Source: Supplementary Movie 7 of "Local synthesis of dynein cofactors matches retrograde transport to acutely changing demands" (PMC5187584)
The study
The authors grow embryonic rat dorsal root ganglion (DRG) neurons in microfluidic chambers that separate distal axons from cell bodies. They change nerve growth factor (NGF) on the axons only, interfere with axonal mRNAs or protein synthesis, and film cargo movement.

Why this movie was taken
It is one condition in a set combining NGF levels and siRNAs. On day 3, axonal NGF was lowered to 5 ng/ml and the axons alone were transfected with siRNA against Pafah1b1, the mRNA for the dynein regulator Lis1. After 24 h, the axons received 100 ng/ml NGF with LysoTracker Green, 15 min before imaging. LysoTracker labels acidic vesicles, in axons mainly late endosomes and autophagosomes. The single panel shows a field of axons, apparently in a blue-to-green-to-yellow intensity scale (colour key not given). Images were taken every 13 s for 4 min; 19 frames. No clock or scale bar is visible, and the direction of the cell bodies is not marked.

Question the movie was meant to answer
How do labelled vesicles behave in these axons, which stay in place, which move, and in which direction?

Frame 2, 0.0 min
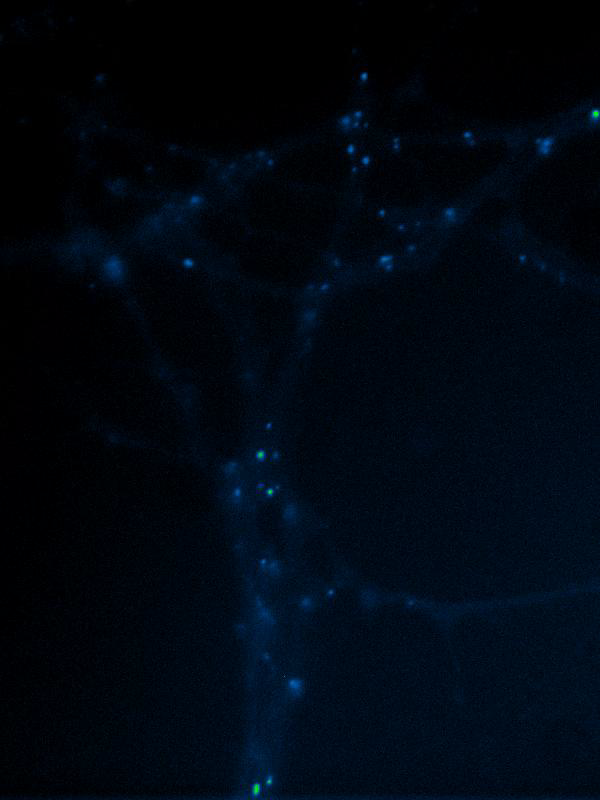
These are the distal axons of sensory neurons, intact but kept in a separate chamber from their cell bodies, so NGF and siRNA reach only the axon. In other work, autophagosomes form in distal axons and nearly all acidify there, while newly formed endosomes are acidic only in part (PMC12005423); acidic ones trap LysoTracker. Dynein carries most of them along microtubules toward the cell body, while kinesins pull outward, so a vesicle may run, pause or reverse. Lis1 helps dynein assemble with dynactin and adaptors and start moving, and in DRG axons loss of Lis1 disrupts retrograde transport of LysoTracker-labelled organelles (PMC9025594). Axons can make some Lis1 locally from Pafah1b1 mRNA; here that mRNA was targeted for a day in low NGF, and then NGF was raised shortly before filming. The test is whether vesicles can still respond without new axonal Lis1, although nothing in this movie reports how well Lis1 was reduced.

At the start, the axons hold many separate acidic vesicles, strung along a thick bundle and the thinner branches that split from it, so a day after siRNA treatment they still contain compartments acidic enough to trap the dye. A few vesicles are much brighter, probably more acidic, larger or clustered. Several cluster near branch points, and the broader, hazy spots may be axonal swellings or out-of-focus vesicles. One frame cannot show which are moving, and without the cell-body direction marked, retrograde cannot yet be assigned.

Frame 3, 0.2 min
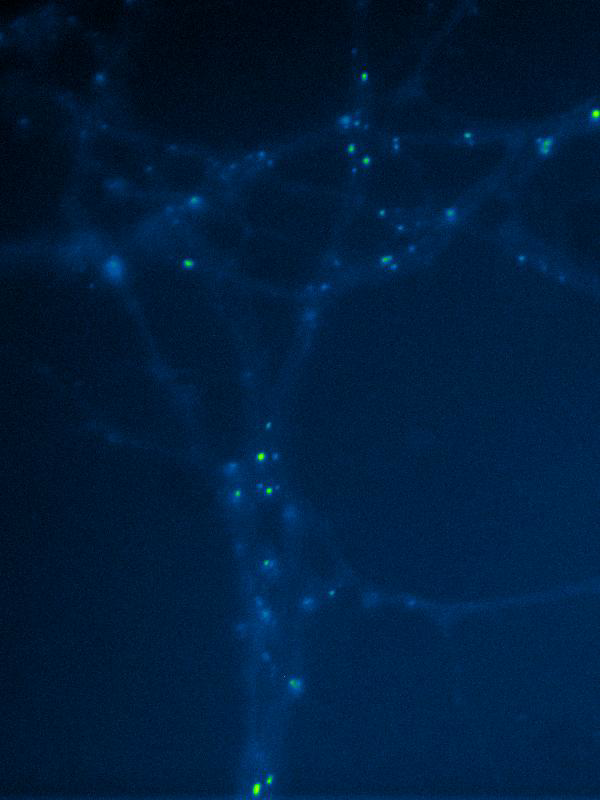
Most of the acidic vesicles stayed where they were for these 13 s. The groups in the thick bundle, at the branch points and along the thin branches keep almost the same arrangement. In other work, retrograde endosomes in DRG axons average 1 to 2 µm/s (PMC4674899), so a vesicle on a steady dynein run would have gone well over 10 µm; most of these are probably paused, tethered or held by opposing motors.

Two vesicles break the pattern. One small vesicle in the upper-crossing cluster is gone from its place while its neighbours remain; it may have left on a run too fast to follow or dropped out of focus, since no track shows where it went. On the branch running up and right from the bundle, the lower member of a close pair shifts by about its own width away from its partner, which could be a short motor step or just jiggling.

The vesicles did not suddenly acidify: the cell-free background brightened along with them, so this is a change in imaging or display. It also exposes fainter axons joining the network. Pauses are normal, so one interval cannot show that loss of Lis1 is holding these vesicles; longer tracking and the control conditions are needed.

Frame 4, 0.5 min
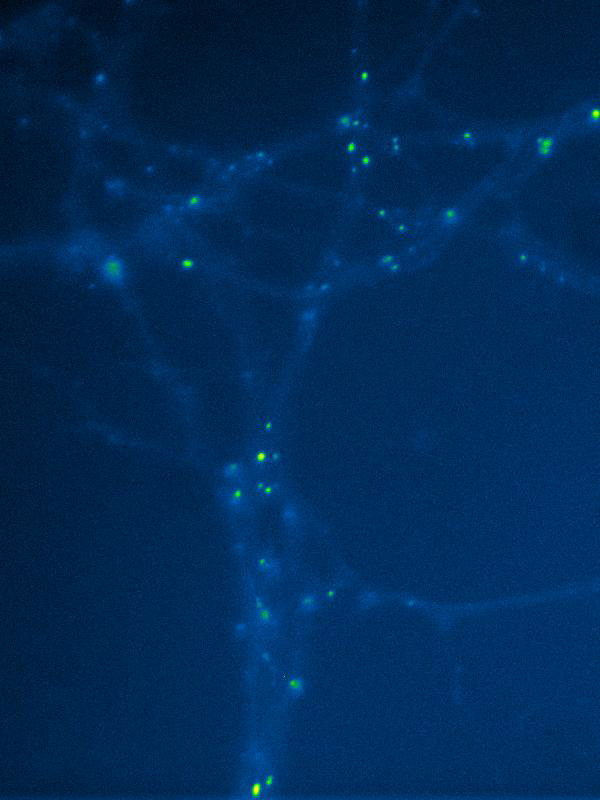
Nearly all the acidic vesicles remain parked for a second interval, so they have now gone about 26 s without a run. The cluster at the upper crossing, the bright solitary vesicle on the thin left branch and the groups in the thick bundle all keep their spacing. Such stillness begins to favour long pauses, with the vesicles tethered, held by opposing motors or lacking active dynein, over brief stops between runs.

The clearest exception is a small vesicle midway down the bundle, which shifts by about its own width relative to the hazy swelling beside it. Because the swelling stays put, this is probably local movement within the axon rather than drift, but it goes more across the bundle than along it, so it is not yet transport.

Vesicles and cell-free background brighten together again, so this does not show new acidification. Weak Lis1 supply could explain the stalling, but this condition alone cannot show it.

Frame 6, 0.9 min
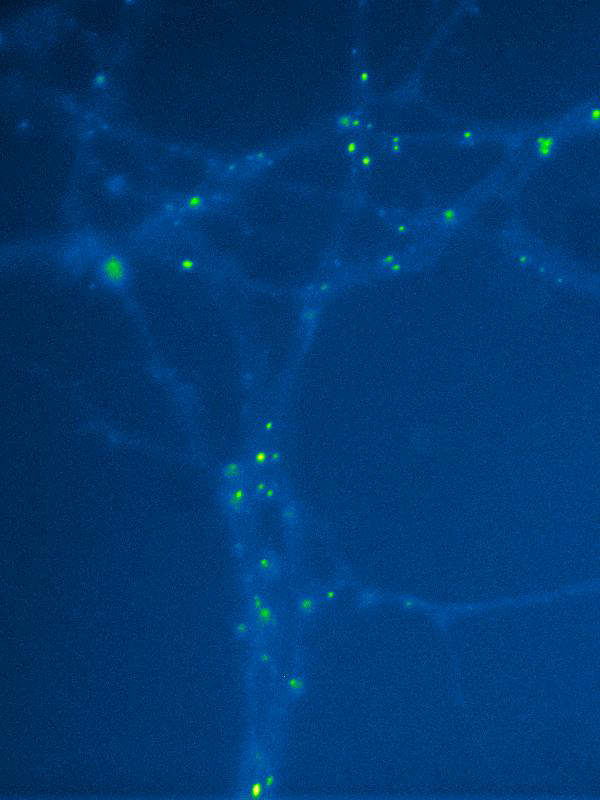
Most acidic vesicles are still held in place, now for about 52 s. The main vesicles of the upper crossing, the solitary vesicle on the thin left branch and the groups in the bundle are where they began. Such long shared stillness makes brief pauses between runs less likely for these vesicles. They are probably tethered or short of productive motor force, though the movie cannot say which.

The exceptions are small. In one close pair near the top of the bundle, the lower vesicle moves nearly its own width away from its partner, so it is not rigidly tied to it, but this is still too short to count as a run. In the mesh of thin upper branches, a small vesicle dims almost to nothing at its site within 13 s, and a second, just below the crossing, fades in the same interval, while neighbours stay bright or brighten. They may have departed, left focus or lost acidity. Fading together at separate sites makes a small focus change likelier than two departures, and no clear track leads away, so I would not call it transport.

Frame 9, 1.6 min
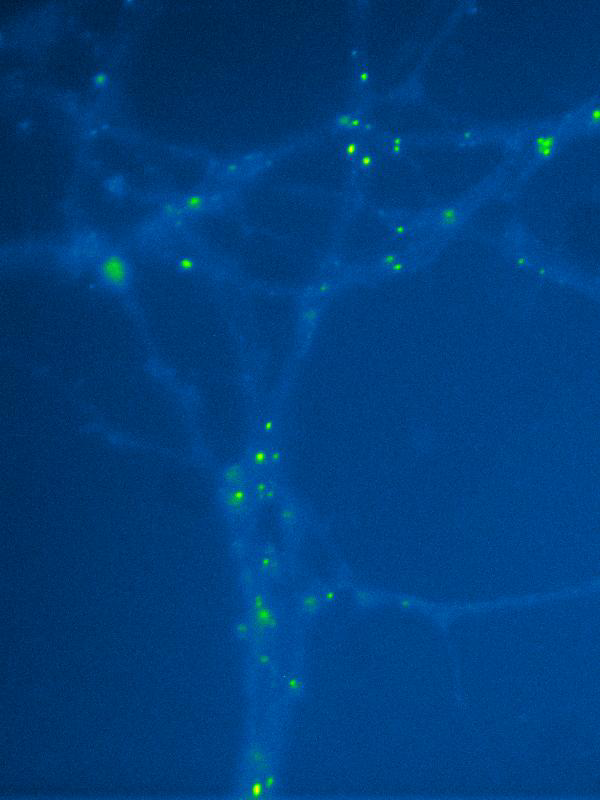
Most acidic vesicles remain anchored for another 40 s or so, bringing the stall to about 1.6 min. The trio on the upper right branch, the solitary vesicle on the thin left branch and the brightest vesicles in the bundle hold their places, and no vesicle makes a clear run along an axon.

The small vesicle beside the hazy swelling midway down the bundle explains its earlier shift: it moves about its own width, dims, then reappears almost where it began. That fits confined jiggling or a tug-of-war between opposing motors, rather than the start of transport.

A vesicle on the upper right branch fades in place, and the last of a row on the lower right branch disappears without a track. Because some other vesicles also dim or blur, focus change or bleaching is as likely as loss of acidity. Local motion without progress is compatible with too little Lis1 to start dynein runs, but also with tethering.

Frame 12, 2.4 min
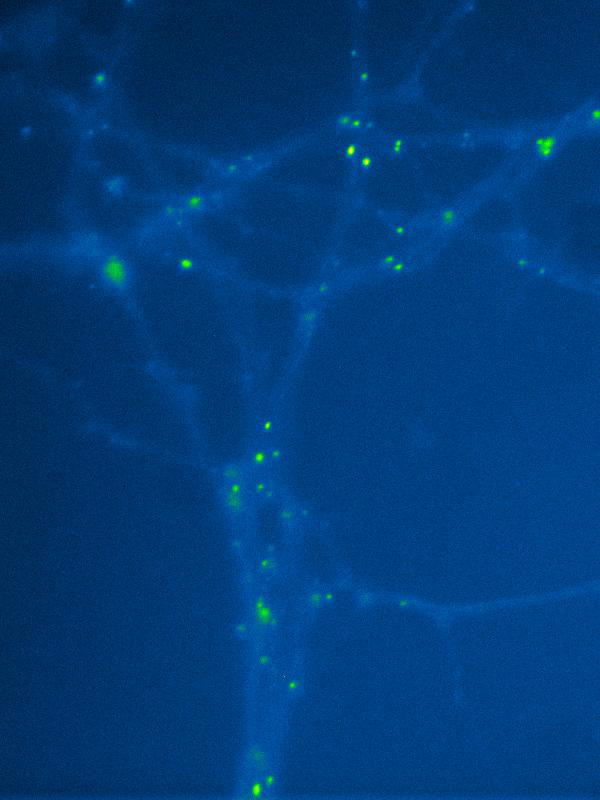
Most acidic vesicles remain immobile along the axons, extending the stall to nearly 2.4 min. The upper-crossing cluster, the trio on the upper right branch and the solitary vesicle on the thin left branch hold their places, and no continuous run can be followed.

Two vesicles do make small displacements. A hazy one where the side branch leaves the bundle moves about its own width toward its brighter neighbour early in the interval, then stays there. Near the top of the bundle, a small vesicle separates from a hazy one in the last 13 s, moving about its own width obliquely along the bundle. These are probably brief motor steps or release from a local tether; either way, movement has not become sustained transport.

Two faint vesicles appear without a visible track. One, in the bundle about two vesicle widths from the vesicle that jiggled earlier, sharpens from a hazy spot, nearly vanishes and returns at almost the same site, which fits cargo moving through focus better than an arrival. The other appears just outside the bundle in the last frame, and may have entered focus or arrived between frames. Faint vesicles in the upper branches sharpen and blur together, making focus a likelier cause of the earlier fades. The stall fits weak dynein activation, but does not prove Lis1 loss.

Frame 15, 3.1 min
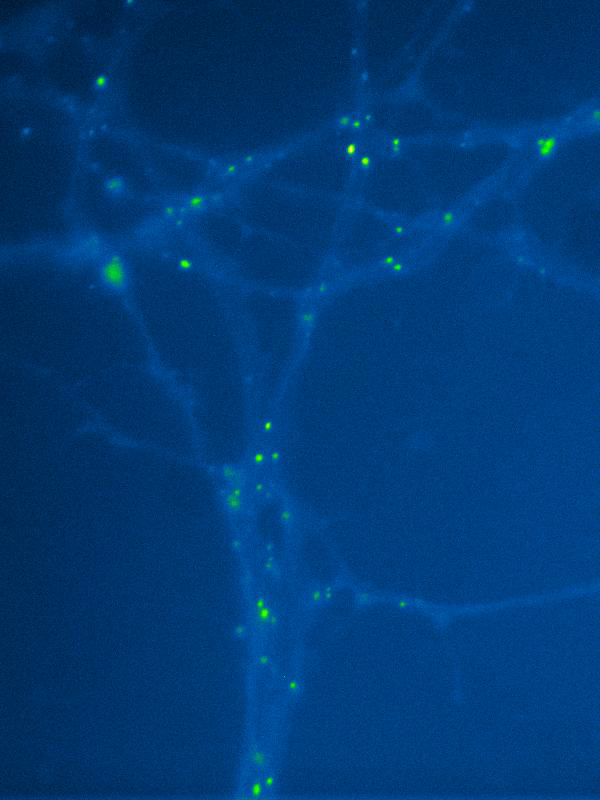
One acidic vesicle now probably makes the first run in this movie, while nearly all the others stay parked past 3 min. It is the faint vesicle that appeared just outside the bundle, so I now read it as cargo rather than something that merely drifted into focus. It pauses for one interval, moves several vesicle widths down the thin axon that crosses to the side branch, and is gone from that spot 13 s later, when a new faint vesicle sits beside the pair at the branch base. That is probably the same vesicle, though the gap between frames leaves the link uncertain. If so, these axons still have working motors and tracks, but the run could be driven by dynein or kinesin.

The vesicle that had separated from its hazy neighbour near the bundle top slips partway back, as expected for confined motion or opposing motors. Rare runs amid widespread stalling fit scarce dynein activation, but only the controls can link this to Lis1.

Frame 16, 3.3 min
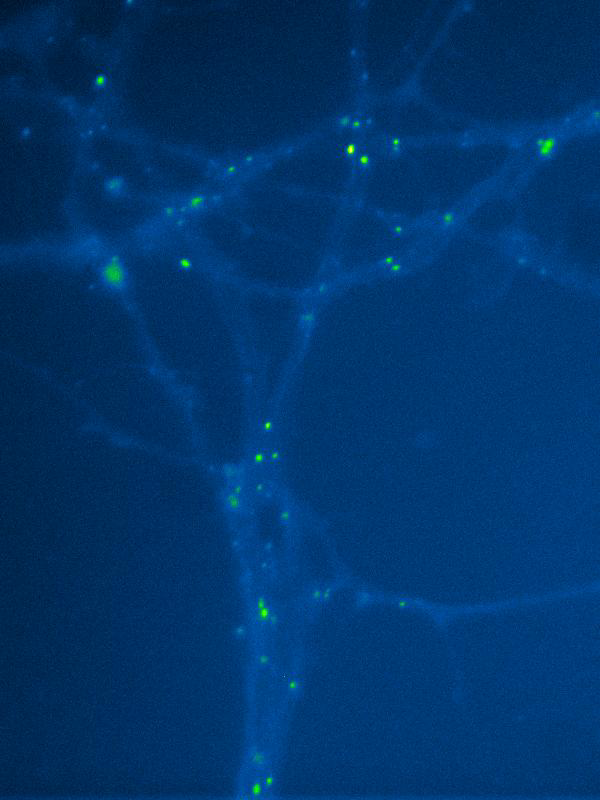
Acidic vesicles remain almost entirely parked, now for about 3.3 min, and the probable run of the last interval does not continue. The faint vesicle thought to have arrived at the side-branch base is still among its neighbours there, less distinct but not travelling on. If it is the same cargo, its motors moved it only briefly before it paused or was caught where the axons join.

The one clear displacement is midway down the bundle, where a small, dim vesicle shifts about its own width sideways while the brighter pair below holds still. Like the earlier shifts there, it makes no progress along the axon, so it is probably confined jiggling or a tug-of-war between motors.

Several hazy vesicles dim while thin axons sharpen, which points to a focus change rather than lost acidity. Brief motion without sustained runs still fits poor dynein activation, but tethering would look the same.

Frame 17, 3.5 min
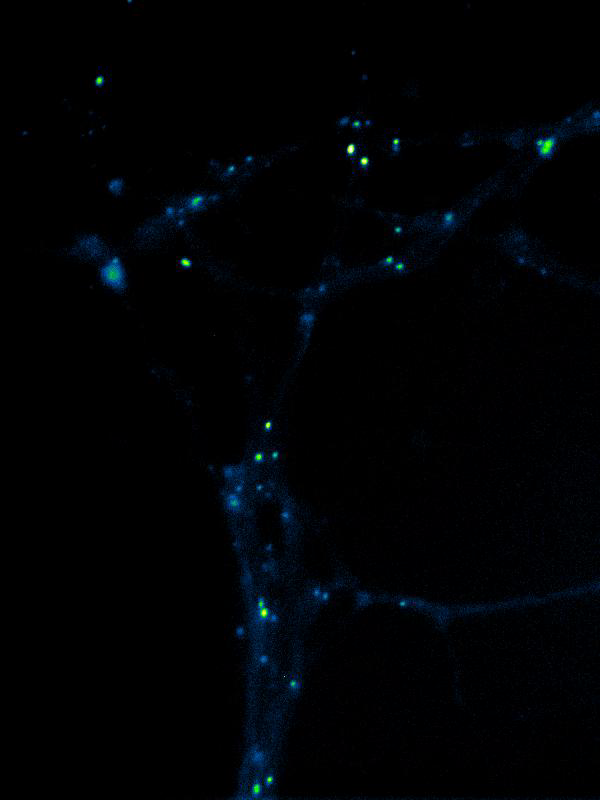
The acidic vesicles stay parked for another 13 s, bringing the stall to about 3.5 min. The upper-crossing cluster, the solitary vesicle on the thin left branch and the groups in the bundle all hold their places. The axons have neither retracted nor lost their vesicles' acidity: their outlines and the cell-free background go dark together while the bright vesicles persist, so this is an illumination or display change.

In the close pair on the branch running up and right from the bundle, one vesicle shifts by less than its own width away from its partner, probably jiggling within a tether rather than starting a run. At the side-branch base, only two vesicles are now distinct. The presumed arrival may have merged with a neighbour or fallen below the darker display, but no vesicle appears farther along to suggest it travelled on. The persistent stall still fits poor dynein activation, without showing that Lis1 loss caused it.

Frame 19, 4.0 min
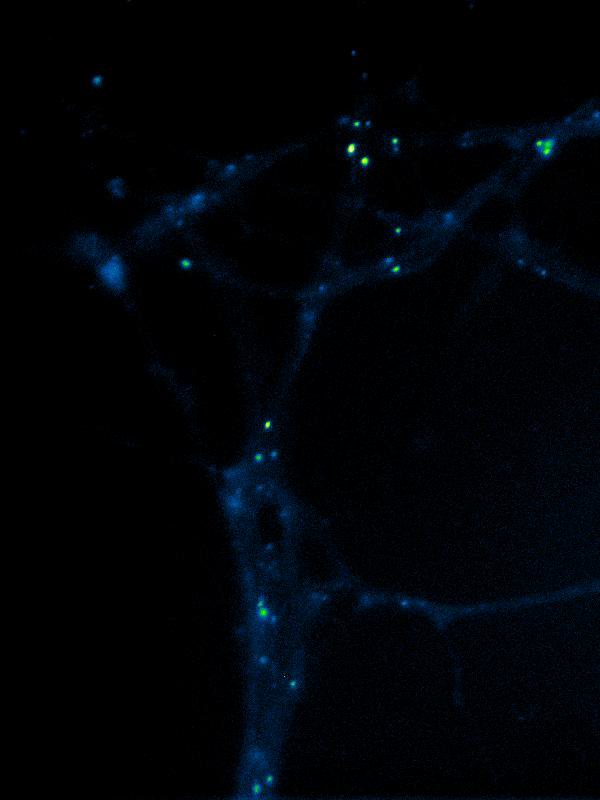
The acidic vesicles finish the movie much as they began, with most parked for the full 4 min. The groups in the bundle, the solitary vesicle on the thin left branch and the upper clusters stay where they were. No new run is seen, but the frame between these two views is blank, so a brief run inside the last half-minute would have been missed; the parked vesicles at least kept or regained their places. In the close pair on the branch running up and right from the bundle, one vesicle shifts by less than its own width toward the bundle, which still fits jiggling on a tether.

Many vesicles dim while the axon shafts become easier to see, including the pair at the side-branch base and a faint vesicle at the bundle's edge. Lost acidity could release LysoTracker into the axon, but focus or display change is likelier because the background also lifts. No vesicle appears farther along the side branch, so the presumed arrival has not visibly travelled on.

The axons thus keep acidic cargo that rarely moves, despite restored NGF. That fits dynein lacking newly made Lis1, but only the control siRNA and NGF conditions can test it, and retrograde direction remains unassigned.

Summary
Sensory axons contain acidic late endosomes and autophagosomes, which trap LysoTracker while their proton pumps work. In other work, dynein carries most of these toward the cell body, kinesins oppose it, and Lis1 helps dynein start moving; in DRG axons, Lis1 knockdown disrupts retrograde transport of LysoTracker-labelled organelles (PMC9025594). Here, axonal Pafah1b1 mRNA was targeted in low NGF, then NGF was raised.

From 0 to 1.6 min, most trackable vesicles stayed parked in the bundle, thin branches and upper crossings. A few small vesicles vanished or faded at their sites without a track. Small displacements did not become transport; one vesicle in the bundle shifted, faded and reappeared near its start, probably by confined motion or opposing motors. A faint vesicle appeared beside the bundle by 2.4 min and probably ran toward the side-branch base by about 3.1 min, though its identity across frames is uncertain. It was not seen travelling on, and by 4.0 min the main groups remained in place. Shared brightness swings reflect imaging or display, not acidification. Rare movement fits poor dynein activation, but tethering fits too.

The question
The movie answers partly. Most vesicles stay in place: of the 60 brightest in each frame up to 3.3 min, about 97% have a vesicle at the same site in the next frame, and about 84% sit at sites occupied for at least three quarters of that time. Others jiggle by about their own width. One probable run, between 2.4 and 3.1 min, goes from the bundle's edge toward the side-branch base, covering about eight vesicle widths in its first visible step. Retrograde or anterograde cannot be assigned because the cell-body side is unmarked, and 13 s gaps, plus a blank frame near the end, could hide fast vesicles.

The companion movies make the stillness meaningful. With the same NGF rise but no siRNA (DMSO-treated axons), vesicles visibly run along the axons and the same two figures are about 75% and 39%; at baseline NGF they are about 92% and 74%. The field here is thus much stiller than the NGF-stimulated one, and close to the NGF plus anisomycin movie (98% and 93%), where protein synthesis is blocked. This fits a need for local Lis1 synthesis in the response to NGF. But these are single fields with different axon layouts, siRNA against Pafah1b1 with NGF withdrawn gives more movement (85% and 59%), and no control-siRNA movie or Lis1 measurement is in the set, so the cause is not proven.

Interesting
First, many long-parked vesicles sit near axon crossings and branch points. Junctions may tether cargo or offer difficult microtubule tracks, or simply contain more axons. Confidence is low to moderate; mapping pauses against microtubules and individually labelled axons, with control siRNA, would test it.

Second, vesicles lose signal unequally. The bright vesicle at the far end of the upper right branch loses about 85% of its contrast between 0.5 and 3.3 min, without leaving its site, while the nearby trio stays bright, and one in the upper bundle also fades. They could have lost acidity, but focus, bleaching or departure is possible, so confidence is low. A pH-insensitive membrane marker with z-stacks would separate these.

Third, a side-branch vesicle creeps by about its own width toward the bundle between 0.5 and 2.4 min, although the field as a whole barely drifts, and a neighbouring swelling appears to shift the same way. The axon itself may be sliding or stretching, rather than motors moving cargo. Confidence is low; tracking axonal mitochondria or bleached microtubule marks would test it.

